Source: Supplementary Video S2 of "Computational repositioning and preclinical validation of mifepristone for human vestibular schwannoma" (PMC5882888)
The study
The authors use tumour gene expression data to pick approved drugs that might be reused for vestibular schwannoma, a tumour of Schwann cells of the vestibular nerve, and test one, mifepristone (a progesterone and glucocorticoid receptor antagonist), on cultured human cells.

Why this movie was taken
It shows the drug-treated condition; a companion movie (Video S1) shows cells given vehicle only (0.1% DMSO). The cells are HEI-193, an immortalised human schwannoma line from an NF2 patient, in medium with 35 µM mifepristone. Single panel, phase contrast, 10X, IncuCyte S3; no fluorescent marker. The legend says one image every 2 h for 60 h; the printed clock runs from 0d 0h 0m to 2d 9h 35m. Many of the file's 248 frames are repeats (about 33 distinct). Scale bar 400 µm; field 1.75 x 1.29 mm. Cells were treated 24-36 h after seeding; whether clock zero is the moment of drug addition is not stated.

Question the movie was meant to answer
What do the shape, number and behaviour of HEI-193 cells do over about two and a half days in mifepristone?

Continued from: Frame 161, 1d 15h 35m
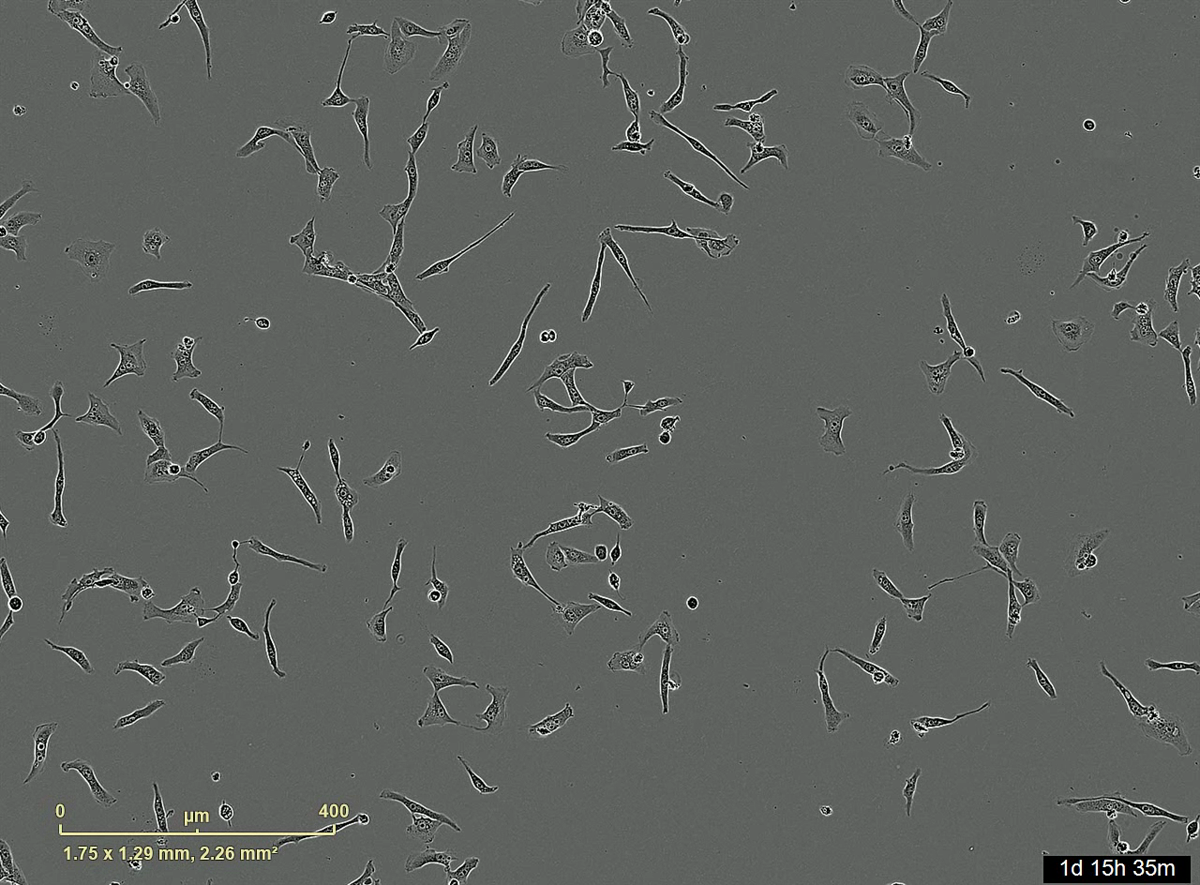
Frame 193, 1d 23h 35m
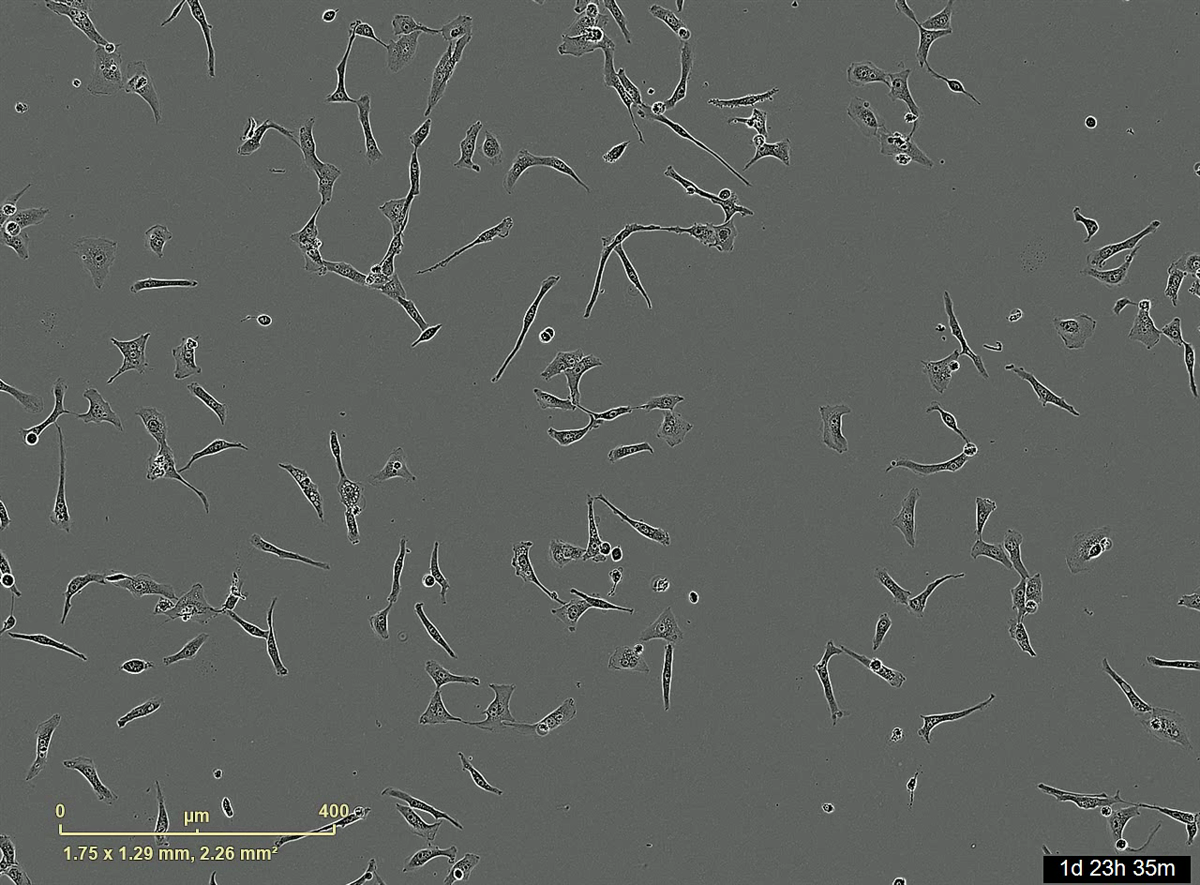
The schwannoma cells still respread and remake contacts, while a few decline. The round and lobed pair beside the central group became one flat cell by 1d 17h 35m and stays spread, with two nuclei side by side from 1d 19h 35m; only one was evident before it rounded. Most likely this cell entered mitosis and separated its chromosomes, then cytokinesis failed or regressed, so one attempt at division added a binucleate cell rather than two daughters. Later fusion of two daughters would look the same. Vehicle-treated cells at these hours show plate-stage cells and separating pairs, and their sheet fills.

Above it, two spindles joined by 17 h 35 min and remain a continuous arch. Another pair separated by 19 h 35 min and rejoined by 23 h 35 min, while the long bridge at right is gone, so contacts remain reversible and motility persists.

Elsewhere, the swollen middle cell of a short left-central chain is conspicuously bubbly, perhaps from cytoplasmic vacuoles or early death. A small spindle at lower right has shrunk to a thin remnant, probably dying. Neither change is widespread, and cell number shows no clear net growth.

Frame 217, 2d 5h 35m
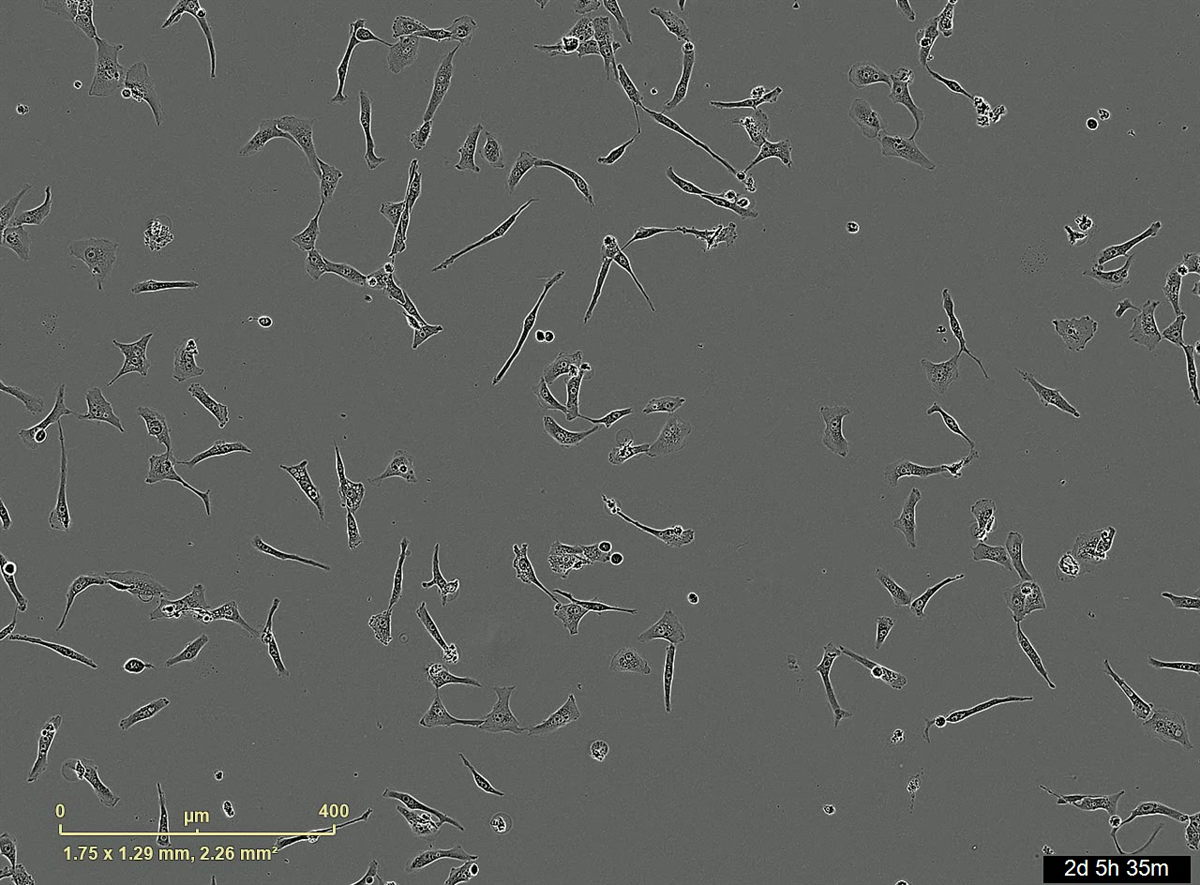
Refractile, lobed clumps now lie on many schwannoma cells, mostly appearing between 2d 3h 35m and 2d 5h 35m, but much of this looks like wreckage settling on cells that are still intact. The spindle ending the upper-right chain keeps its body and nucleus up to the point where a clump sits at its tip. A spindle below the central group carries a crumpled mass and a pale, balloon-like bleb over one half while its other half is smooth, and another bears a cluster at one end. Similar clumps lie free on bare substrate, so loose fragments are reaching this area. Blebbing by the cells themselves could look the same, and no death marker separates the two.

Some failure is better supported. A small star-shaped cell at right drew in its arms and became compact and spiky, and the flat pair at the arch's end had contracted to a spiky mass by 2d 1h 35m and has not respread, probably by actomyosin contraction as adhesions give way.

Loss is still not general. Many spindles hold their place, and bubbly material cleared from the upper-right group, exposing intact flat cells. The swollen left-central cell stays bubbly without fragmenting, which favours vacuolation or slow decline over rapid death.

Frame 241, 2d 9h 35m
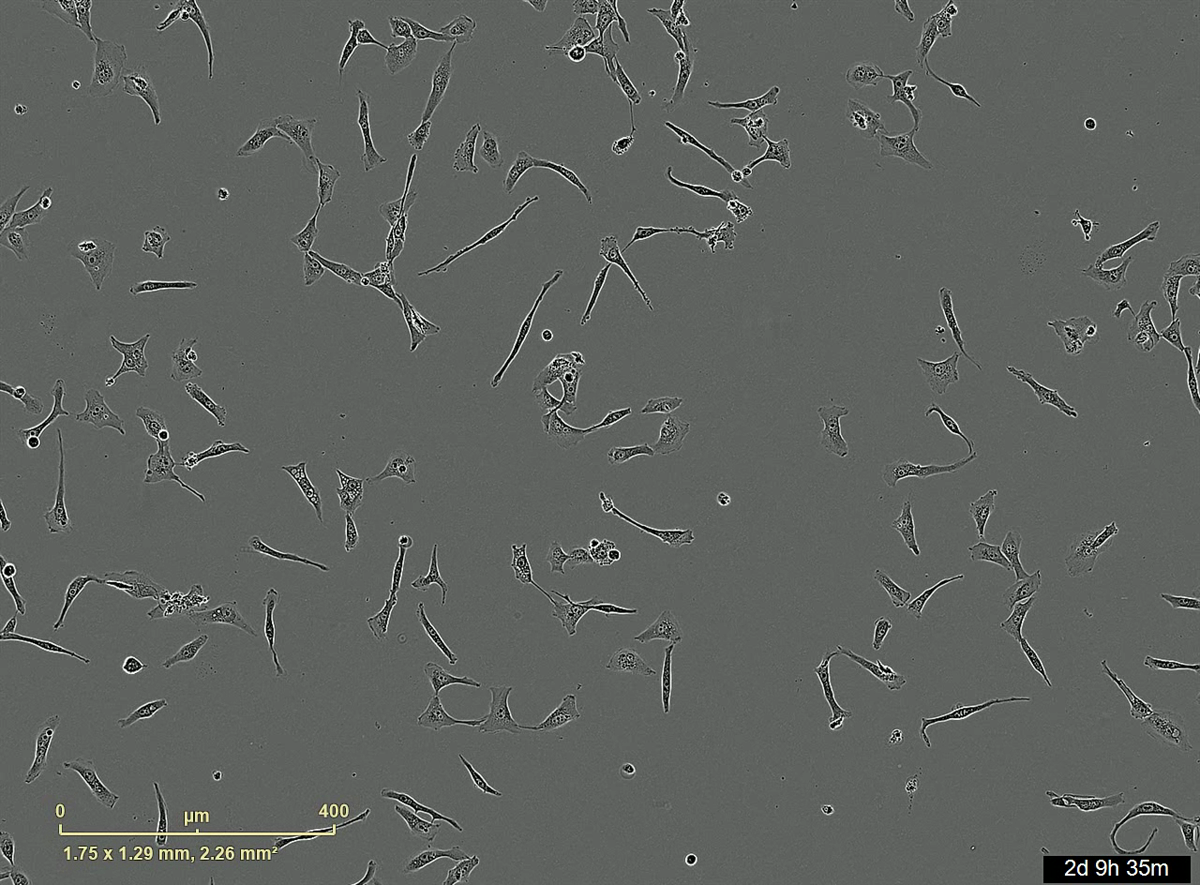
The schwannoma cells are now shedding wreckage, and many that looked as if they were dying are intact. The cell beside the balloon-like bleb was still crumpled over one half at 2d 7h 35m but is now a smooth, attached spindle. A clump at one spindle's tip had slid along it by 2d 7h 35m and is gone by 2d 9h 35m, and the spindle ending the upper-right chain is whole. Material that slides and then leaves a smooth cell is probably debris from dead neighbours, although some cells could have re-formed their actin cortex after blebbing.

Real failures continue. A small spindle balled up on a thin strand by 2d 9h 35m, and one of an upper central pair contracted to a lobed mass. A flat cell in the upper-right group is covered by granular, refractile material, which may be its own breakdown or another settled clump.

Attached cells have by now almost stopped travelling: about 75% of the occupied area is shared between images 10 h apart, against about half from 10 to 20 h. They still cover about 20% of the field, while vehicle-treated cells have filled about 80%. So mifepristone has left these cells elongated, attached and nearly static, with scattered loss but little net growth.

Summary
HEI-193 schwannoma cells move by pushing out actin-rich fronts, gripping the substrate and pulling in their rear. During the first four hours many round cells seem to have attached and spread. From about 10 h the anchored cells drew into spindles and loose chains while crawling and exchanging neighbours. Isolated cells more than three times as long as wide rose from about 7% at the start to about a quarter by 20-28 h and nearly half late on. A few cells probably divided, one ended with two nuclei in a single body, and scattered cells fragmented.

At 1d 7h 35m the clock skipped and loose bodies were displaced or lost, in the vehicle well too, so the plate was probably handled. Movement waned gradually: about half the occupied area was shared between images 10 h apart from 10 to 20 h, and about three quarters in the last 10 h. Refractile clumps appeared on many cells at 2d 5h 35m, but several of those cells were smooth by the end, so much of this was probably clinging wreckage. The cells covered about 17% of the field at the start and 20% at the end.

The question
Yes for shape and growth, compared with the vehicle movie. Both fields begin about 17% covered with similar mixtures of flat, spindle and round cells. Vehicle cells stay broad and polygonal, divide visibly and cover about 34% by 1d 2h and 80% by 2d 9h 35m. In 35 µM mifepristone, cover hardly rises and cells become long and narrow. Cover is not a cell count, but with no visible increase in cells it indicates little net multiplication.

Behaviour goes from active rearrangement to near-stationary, attached cells with scattered contraction and death. Dying remnants also occur in vehicle, and most drug-treated cells stay attached, so this looks more like growth restraint than mass killing. One field per condition is shown, and the hour of drug addition is still not stated.

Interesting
First, the two wells part by about 6-10 h, long before the shared clock skip, so mifepristone was very probably present from the start or close to it. I am confident the skip did not begin treatment. Other cancer lines, glioma included, become spindle-like and arrest at 20-30 µM, reversibly in most, with more actin ruffling and altered adhesion (PMC3562154). Growth arrest elsewhere occurs in G1 and does not need progesterone receptors (PMC6480622). Washout, a low-nanomolar dose and a dexamethasone or progestin challenge would test reversal and receptor dependence here.

Second, migration waned while adhesion and polarity held. Mifepristone slows migration of other cell lines (PMC6480622), but early slowing here resembles vehicle, and later the vehicle sheet is too crowded to compare. Tracking nuclei in sparse drug and vehicle wells, with paxillin and actin reporters, would show whether adhesions stop turning over.

Third, a star-shaped cell rounded, became two bodies, then respread as one cell with two nuclei. Failed cytokinesis is likely, daughter fusion possible, and a single case may be chance in this transformed line. Imaging every few minutes with histone and membrane markers would show whether the drug raises the rate. Annexin V and a caspase reporter would separate dying cells from those merely carrying wreckage.

